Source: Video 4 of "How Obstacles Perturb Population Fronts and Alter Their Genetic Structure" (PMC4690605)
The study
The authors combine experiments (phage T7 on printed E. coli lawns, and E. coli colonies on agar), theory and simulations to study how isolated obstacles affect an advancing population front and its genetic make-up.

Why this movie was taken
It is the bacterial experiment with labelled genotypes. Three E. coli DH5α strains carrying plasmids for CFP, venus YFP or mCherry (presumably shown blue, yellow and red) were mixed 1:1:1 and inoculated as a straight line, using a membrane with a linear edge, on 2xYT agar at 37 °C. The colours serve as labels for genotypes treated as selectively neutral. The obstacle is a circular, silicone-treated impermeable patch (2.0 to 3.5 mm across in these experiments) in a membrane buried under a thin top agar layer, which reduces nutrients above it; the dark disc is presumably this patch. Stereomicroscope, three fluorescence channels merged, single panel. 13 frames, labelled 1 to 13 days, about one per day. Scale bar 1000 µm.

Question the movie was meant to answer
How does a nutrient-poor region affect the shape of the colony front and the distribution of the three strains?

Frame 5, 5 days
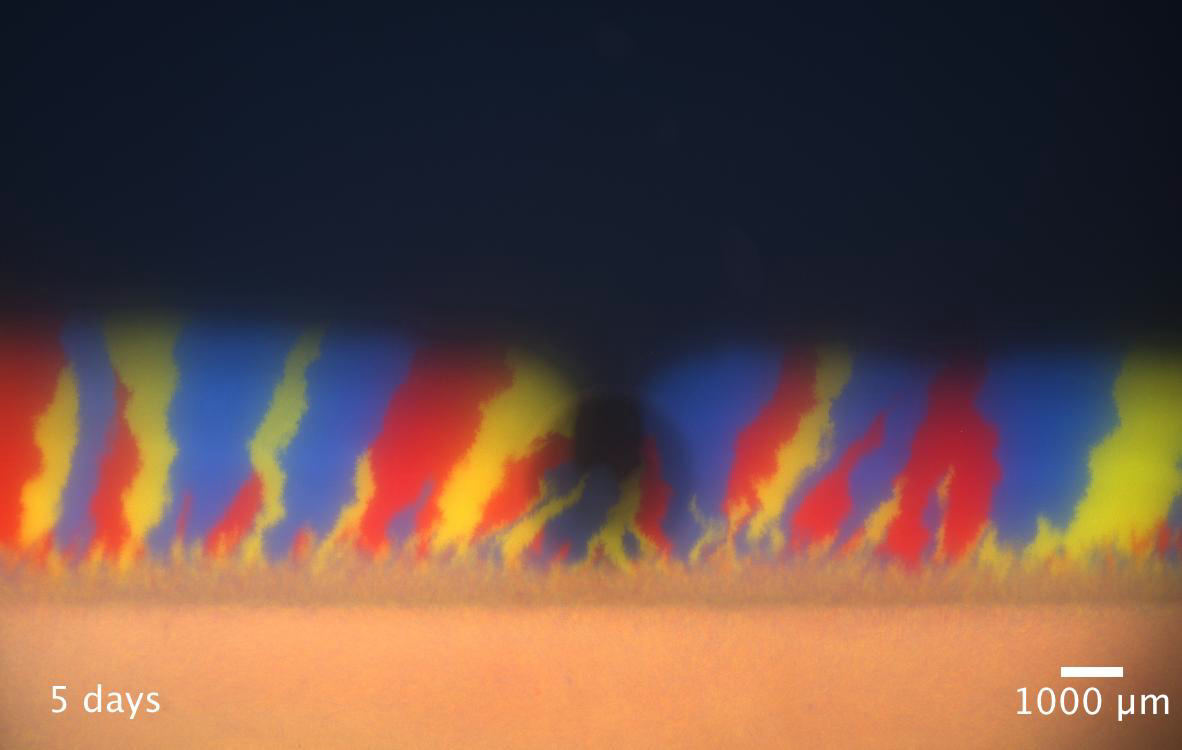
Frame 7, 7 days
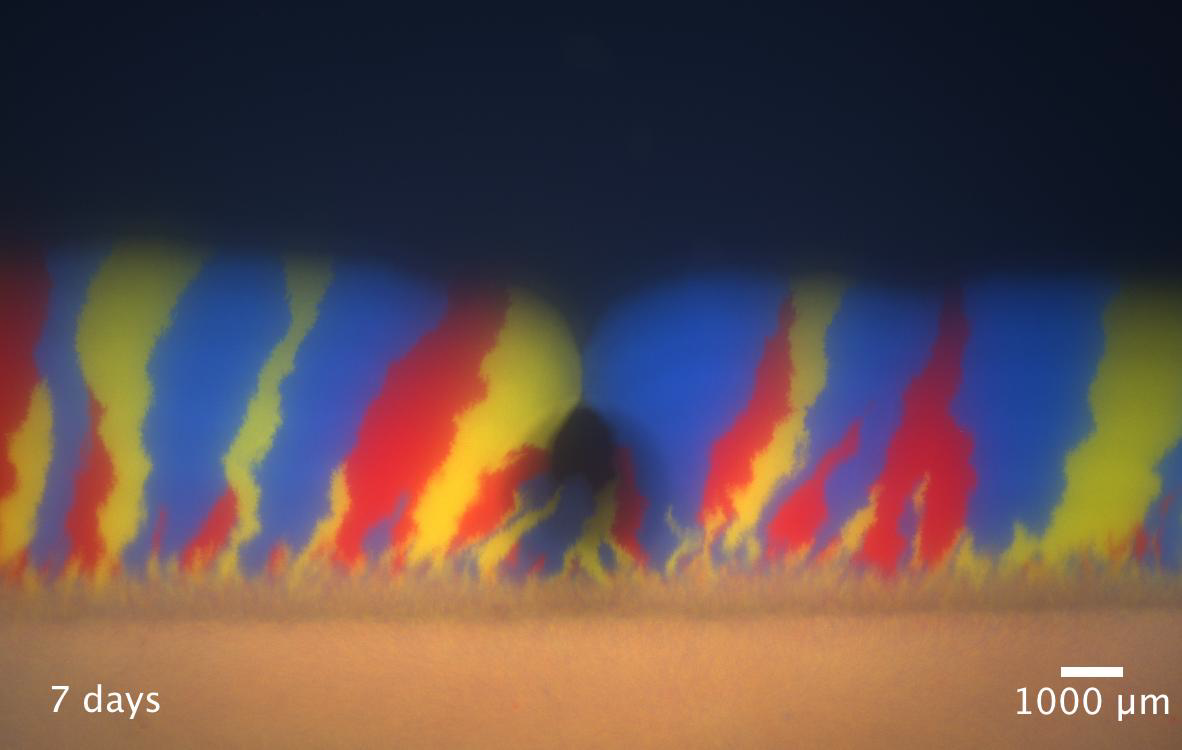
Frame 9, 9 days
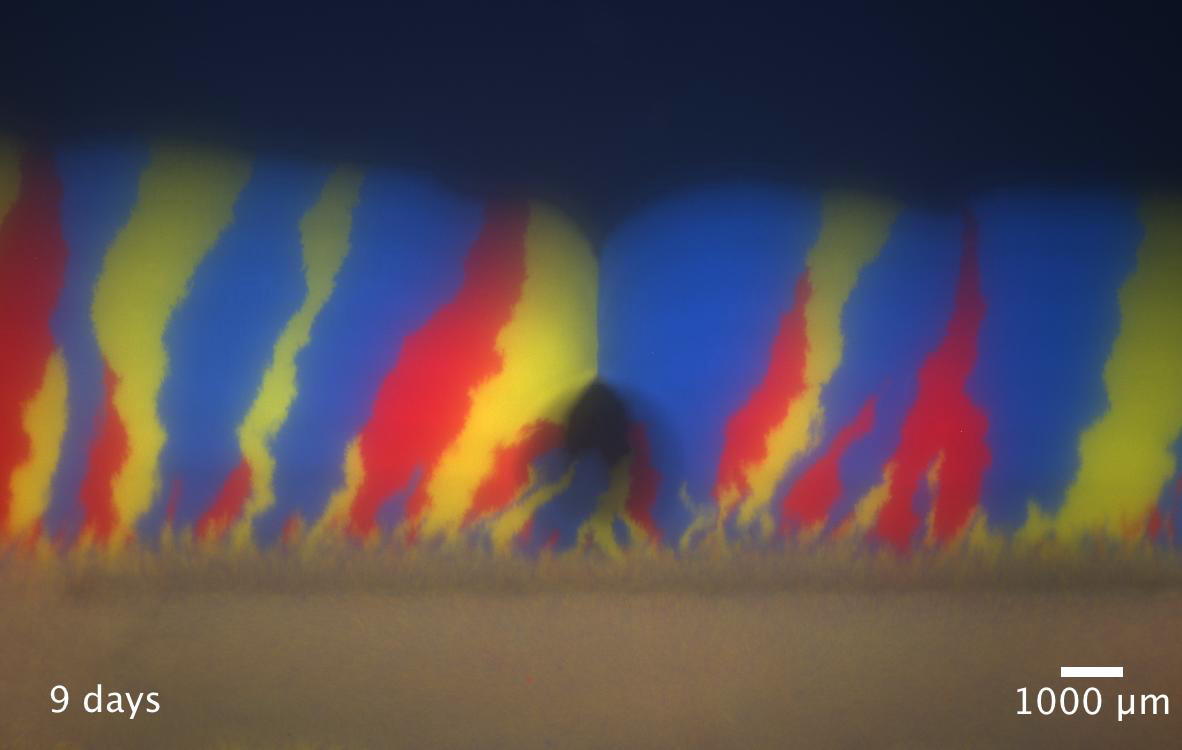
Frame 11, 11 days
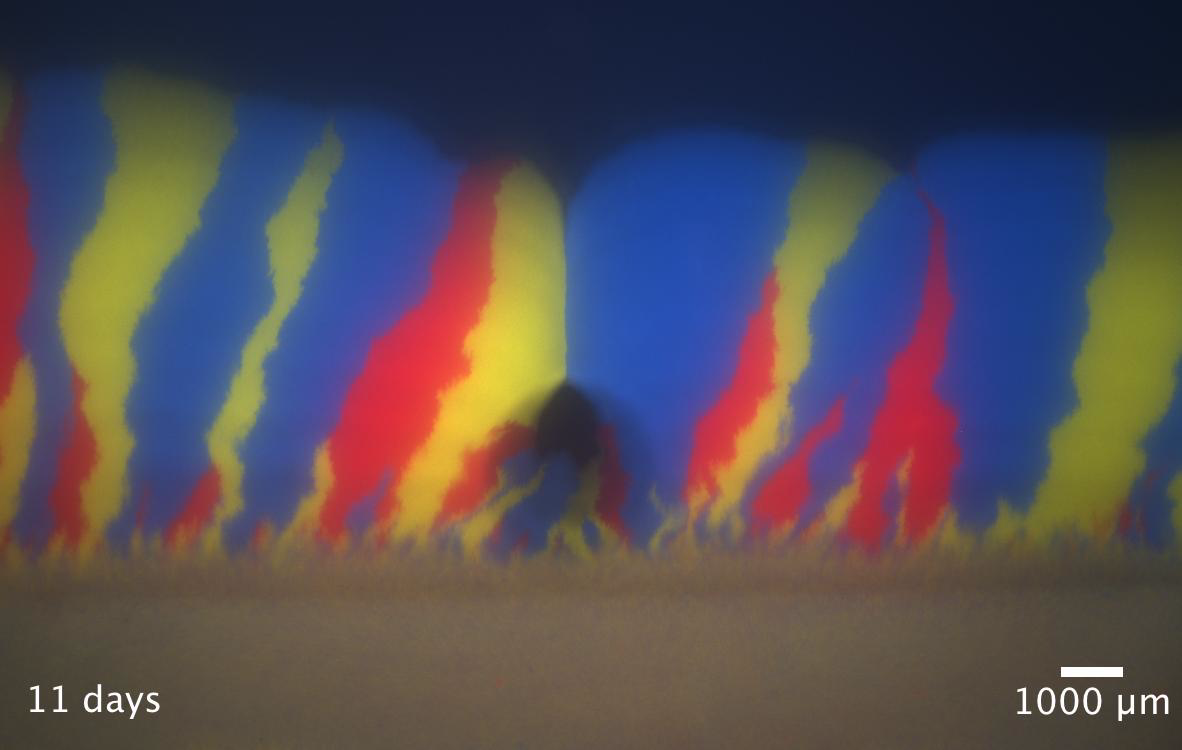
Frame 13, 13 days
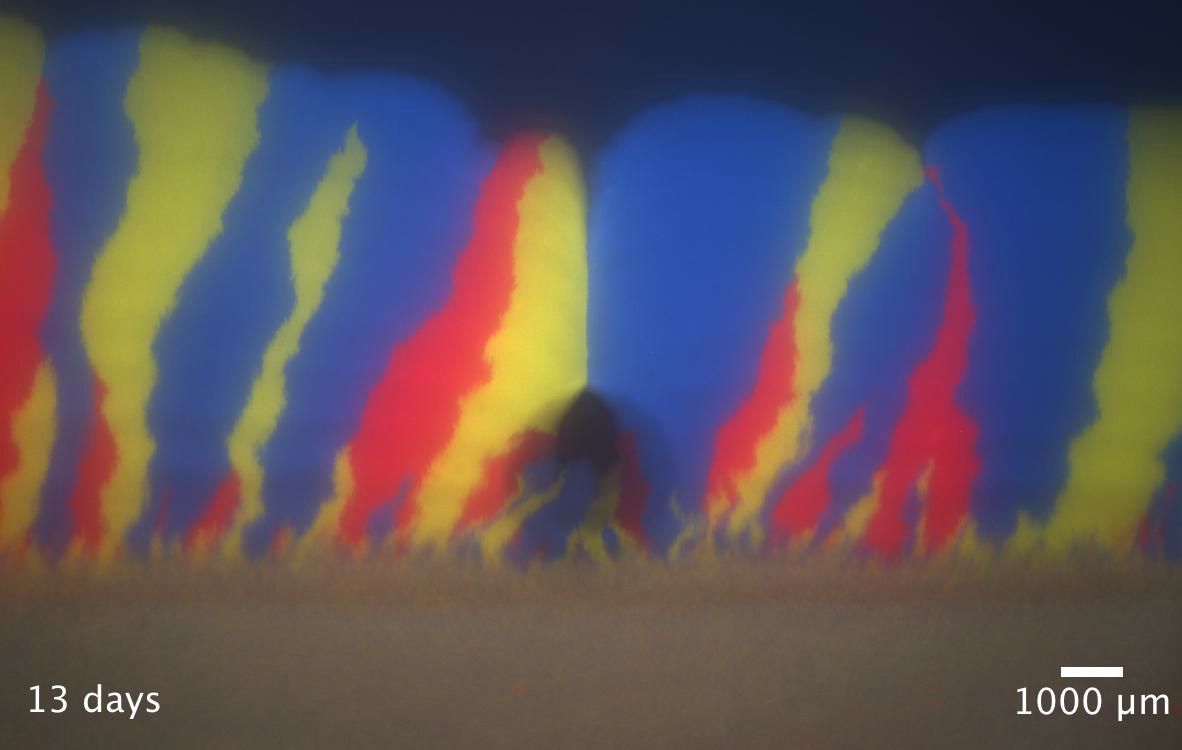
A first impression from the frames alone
The patch benefits one flank only: a pinned seam plus a colony-wide lean may squeeze the left lineage and widen the right one. Seen: both the YFP and CFP sectors that skirted the patch inherited the space behind it by day 7. After that, YFP's frontier shrank from roughly 1 mm to about 0.7 mm, while CFP's grew to nearly 4 mm. The mCherry-YFP border left of the seam and the CFP-YFP border right of the CFP lobe both lean right, while the seam stays almost perpendicular to the starting line. Inference: if lineage borders drift rightward but the cusp fixes the seam, the left sector is driven into a fixed wall, while the right sector's far border moves away from the seam. Handedness and obstacle together would then decide which flank wins. This goes beyond the neutral, symmetric picture. Chance, the lobe's position between two dents, and the neighbours' fitness are alternatives, and this is one colony.

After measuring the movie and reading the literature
One side wins behind an obstacle
In one E. coli colony, nearly all borders between coloured lineages drift rightward while the border formed behind an obstacle stays straight, so the lineage on its left narrows and the one on its right keeps widening.

This rests on one colony with one obstacle. The decisive test, whether the right-hand flank also wins in other colonies, could not be run because the authors' remaining replicates are not shown.

When a colony grows round a nutrient-poor patch, the lineages that graze its two sides share the space behind it. Here they did so at first, then diverged. At closure YFP was 1.93 mm wide left of the seam and CFP 2.74 mm right of it; 3.2 mm further on they were 1.12 and 3.90 mm. Widths at fixed places agree between days, so this is a frozen record. The first reader's "one flank only" is too strong: YFP roughly doubled, then gave most of it back.

Starting position is not the reason: the left outer border began farther from the axis (2.66 mm) than the right (2.05 mm). Direction is what matters. Nine of ten traced borders lean right, the eight non-flank ones by 17 degrees on average, whereas the seam stands at -0.3 degrees and wanders about 4 to 11 times less. Adding this 17-degree drift to the paper's constant-speed geometry predicts 1.19 and 3.49 mm; without drift, 2.66 and 2.05. The fit is imperfect: it underestimates the change nearer the patch and prefers 20 degrees. In the paper's non-handed simulation S5 the flanks stay nearly equal.

The lean seems to belong to the bacteria. S11B Fig apparently shows this same plate; on the opposite side of the strip, growing the other way, sectors again lean to the right of their own growth, judged by eye. DH5alpha twists clockwise seen from above. Against this, the published angle is only 6.4 degrees. With front tilt of about 4 degrees it explains about half of the change, so the size of the lean remains unexplained. mCherry looks weaker: that assists CFP on the right, but should have widened YFP, which shrank. CFP-YFP borders lean right in either order, so CFP is not simply stronger.

The Fig 4B caption reports the tilt, its link to chirality and the straight seam, but not the unequal benefit; Methods gives no left-right comparison. The closest theory treats boundaries between strains of different chirality; passages read in obstacle papers do not mention handedness. The consequence was not found in print, though it follows from two published remarks.

Seen: unequal flanks, common lean, straight seam. Untested: the cause of the lean, that the seam blocks it, and any repeat. Decisive test: left and right widths in the remaining replicates, with colours swapped and with an achiral condition.

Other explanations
Front tilt: left ahead by 2.7 to 5.8 degrees. Real, up to about a third of the lean; 4 degrees alone fits poorly (RMSE 1.19 mm). Contributor; 0.1 as main source of the drift.
Strain fitness: mCherry sectors narrow (borders with mCherry on the right +31 and +17; the isolated border with mCherry on the left -2). That should have widened YFP, whose left neighbour is mCherry, yet YFP shrank. It can help explain CFP exceeding the prediction by 0.4 mm. CFP-YFP borders lean right in both orders (CFP|YFP +17.1, +11.8; YFP|CFP +19.6, +19.5, +21.0), so CFP is not simply fitter than YFP. 0.1.
Chance wandering: 9 of 10 borders share the direction, but they share one front, spread is about 9 degrees, and only one colony is seen. 0.1.
Local mechanics or spreading of the CFP lobe between two dents: its right border leans 20 to 23 degrees, the next border on 21.0. Not needed, not excluded. 0.05.
Pure symmetric notch geometry: gives no lateral movement for borders that start outside the patch width and no widening on the right. Rejected as sole cause.

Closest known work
Nearest: PMC4690605 (source, opened): same colony; tilt, link to chirality and straight seam are reported. Left as new: the unequal fate of the two grazing sectors, its size, and that drift plus a fixed seam accounts for most of it.
PMC8561393 (passages read): DH5alpha sectors twist clockwise from above, 6.4 degrees. Same kind of drift; no obstacle or seam in the passages read.
PMC6307711 (passages read): theory of chiral growth; strains of different chirality form bulges at in-flow and dips at out-flow boundaries. Nearest theory of drift meeting a boundary; here the strains presumably share one handedness and an obstacle makes the line. No obstacle in the passages read.
PMC6513619 (passages read): notes that obstacles doom blocked lineages and boost edge lineages; handedness not found.
PMC8526172 (passages read) and PMC12173482 (word search, no match): obstacles or hotspots; no handedness found.
Hallatschek 2007, Korolev 2011 and Beller 2018 are cited in these papers and were not opened. Nine searches found nothing closer.

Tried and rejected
S11B as an independent replicate: rejected, pattern matches S4. Phase correlation for registration gave doubtful shifts; replaced by template matching. First S5 measurement caught the wrong grey objects; redone. Sign tests in a check assumed 10 of 11 borders; the traced count is 9 of 10 and borders are not independent, so those p values are dropped. Plate-wide gradient as sole cause of the lean: disfavoured by the opposite side of the plate (by eye). Strip tilt: disfavoured by the level start line.

